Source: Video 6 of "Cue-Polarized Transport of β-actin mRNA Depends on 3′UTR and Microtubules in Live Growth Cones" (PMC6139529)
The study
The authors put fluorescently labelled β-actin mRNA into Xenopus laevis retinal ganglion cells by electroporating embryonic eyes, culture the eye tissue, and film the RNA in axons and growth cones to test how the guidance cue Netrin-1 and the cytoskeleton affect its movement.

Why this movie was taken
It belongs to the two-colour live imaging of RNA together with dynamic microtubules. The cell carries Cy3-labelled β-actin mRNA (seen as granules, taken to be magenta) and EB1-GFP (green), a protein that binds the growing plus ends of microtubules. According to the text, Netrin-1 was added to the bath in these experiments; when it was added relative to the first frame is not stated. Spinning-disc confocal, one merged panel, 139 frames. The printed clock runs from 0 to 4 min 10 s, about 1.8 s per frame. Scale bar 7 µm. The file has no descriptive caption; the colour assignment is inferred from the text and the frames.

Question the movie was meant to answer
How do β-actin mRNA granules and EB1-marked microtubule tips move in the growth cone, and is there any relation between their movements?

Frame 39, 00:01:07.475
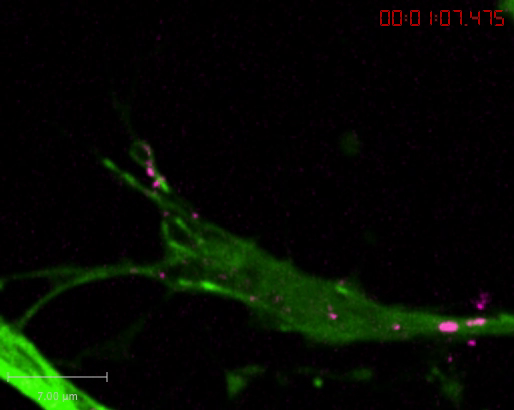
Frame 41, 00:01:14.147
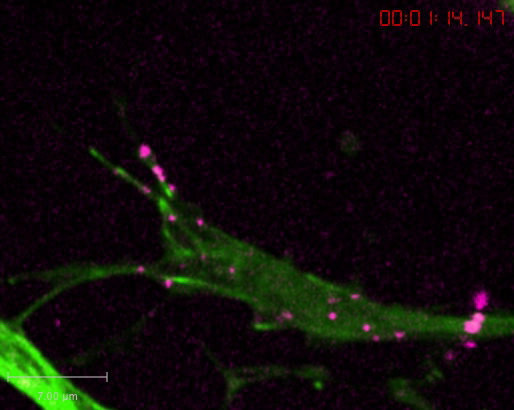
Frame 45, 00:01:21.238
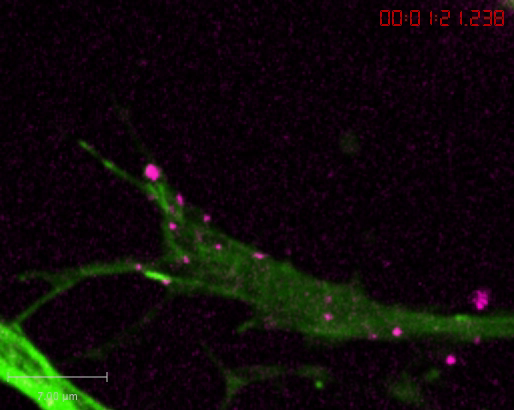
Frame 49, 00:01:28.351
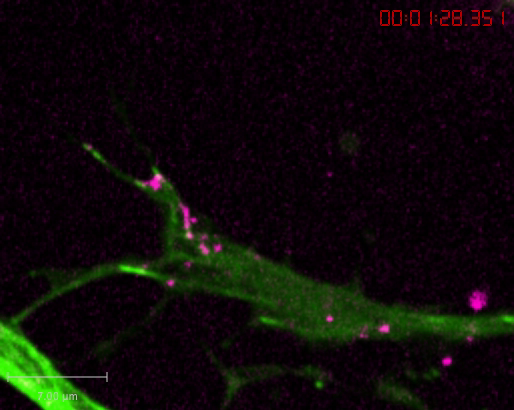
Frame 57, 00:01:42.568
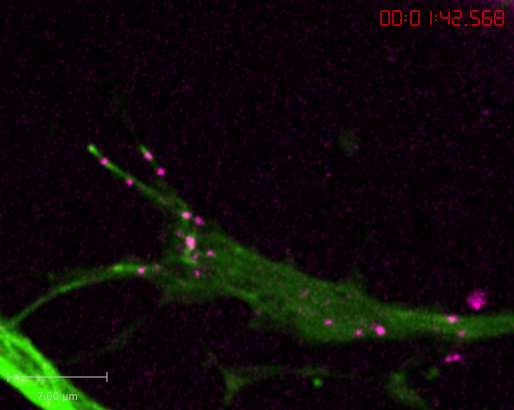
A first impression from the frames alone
Β-actin mRNA gathers at a microtubule bend and travels back with it, the longest RNA-microtubule association in the movie. RNA collects at the neck of the EB1 loop before the recording break. By frame 40 a large RNA mass sits where the loop was. It briefly takes a C shape (frame 44), compacts, and withdraws several micrometres by frame 57 beside hooked or ring-like EB1 (visible under the cluster at frame 52), while parts split off. The companion here is bent, withdrawing microtubule rather than a growing tip. Inference: sharp curvature, or opposing polarity in a hairpin, may stall motor-borne granules and trap cargo. The RNA-channel brightness step at 1:12 prevents comparing the amount of RNA across the break.

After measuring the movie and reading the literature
RNA gathers around a looped microtubule and retreats
In one nerve growth cone, RNA granules moved around a tiny loop made by a growing microtubule, then bunched, retreated toward the cell and broke up; this was seen once, and nothing shows that the bend trapped them.

The decisive tests cannot be run: this movie has no tubulin, actin or membrane label, and it shows one loop in one growth cone. What follows is one event, and its mechanism is untested.

A microtubule tip in a thin process curls back on itself. EB1 forms a hook at frames 4-18 and a ring a little over a micrometre wide at 20-39. The first reader saw RNA collect there and withdraw, and suggested that bends trap cargo.

The gathering and retreat are real. RNA at the loop and neck doubled between frames 36 and 38, and a mass then retreated 2.7 µm in 14 s. But the doubling is ordinary. Similar rises occur in 4 of 37 frame pairs in this strip and 3 to 10 of 37 in four other strips, and sustained rises are commoner in the others. The sudden swelling at frame 40 is mainly a display change: fixed debris also brightens 2.5-fold, and rescaled RNA before and after is similar.

Other parts fail or weaken. A granule on a straight neighbouring process was followed longer, 83 s, while moving inward, with strong EB1 for 30 s and weaker EB1 later. During frames 40-45 EB1 at the mass is as dim as on the fading ring, so a bend there is neither shown nor excluded; bright EB1 returns with a new comet at 46-48. Two RNA clusters exist at frame 49, so the cluster at 52 is not simply the same mass.

Before the gathering, RNA and an EB1 comet moved round the loop together. Their mean angular separation in frames 20-28 is 20°, against a median of 90° over imposed offsets, and 15-35° across nine choices of centre. RNA appears ahead at frame 29 in all nine; later frames are ambiguous. RNA therefore passed the sharpest curve without stopping, which argues against simple trapping by curvature. Three sharp kinks in Video 5 carry no large RNA mass.

The likeliest account is that RNA stays with a microtubule end that loops, loses EB1 and withdraws. Simple confinement in a retreating process, chance meeting of granules, and a curled RNA worm like Figure 7's remain open.

The nearest paper opened is the source itself, which reports outward trailing and says granules never overtake EB1. Figures 5 and 6 and the supplement do not report this event. Retrograde microtubule movement and growth cone loops are known separately. What remains new is a single case of RNA circling a looped tip and then retreating.

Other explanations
1. Curvature or opposed polarity traps RNA (first reader). For: RNA sits at the neck in frames 36-38. Against: RNA went round the tightest part of the same loop without stopping (1 of 1); a straight tip held RNA longer (1 of 1); 0 of 3 kinks in Video 5 carry a large mass; the neck rise is not larger or more sustained than elsewhere. Stalling at the neck alone is not excluded. 0.1.
2. RNA confined in a narrow withdrawing process, without microtubule binding. For: mass and process move together while EB1 is dim. Against: ordered circling with EB1, which does not cover frames 40-45. 0.3 for the retreat phase.
3. Chance meeting of granules. For: comparable doublings in all four comparison strips. Against: does not explain the joint retreat. 0.3 for the gathering.
4. Display artefact. Accounts for most of the jump at frame 40 (~0.9), not for the whole event (0.05).
5. Curled 'RNA worm'. For: C shape at 44, streak at 49, and the paper's worms bend and split. Against: separate round granules at 36-39; the paper's worms were seen with UTP label. 0.15.
6. Clumping as dynamic microtubules are lost. For: clumps in the colchicine panel. Against: clumps are already present in its first frames and EB1 was still at the neck here. 0.1.
The figures are not exclusive.

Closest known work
Nearest: PMC6139529 (source, opened). Same movie; RNA trailing EB1 outward, and separately RNA worms. Left as new: RNA circling a closed EB1 loop, and a bunched retreat.
PMC3907036 (opened): in Xenopus growth cones microtubules generally move retrograde through coupling to actin flow; no RNA.
PMC4485311 (review, opened): growth cone microtubule looping after CLASP overexpression or Wnt3a; no RNA.
PMC7873188 (abstract only): vesicle precursors pause at microtubule ends; different cargo, no loops.
PMC9917429 (abstract only): EB1 is needed for growth cone advance; no RNA.
Searches on curvature-trapped cargo or RNA at loops found no match; the search covers openly licensed titles and abstracts only.

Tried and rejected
The neck doubling as evidence of special trapping: rejected, since comparison strips double as often or more. Amount of RNA across the break: gain 1.8-2.5 with saturation near 197, so only 'no influx required' is kept. Subtracting blue from green: unnecessary, because magenta debris has almost no green, so angles were repeated with raw green. Claiming EB1 absent under the mass: withdrawn to 'as dim as the fading ring'. Independent-angle chance test (0 of 20,000): not relied on because successive frames are correlated. Automated ring fit: poor after frame 34. One mass followed from frame 40 to 57: rejected, two clusters at 49. Image jump at the break: none.

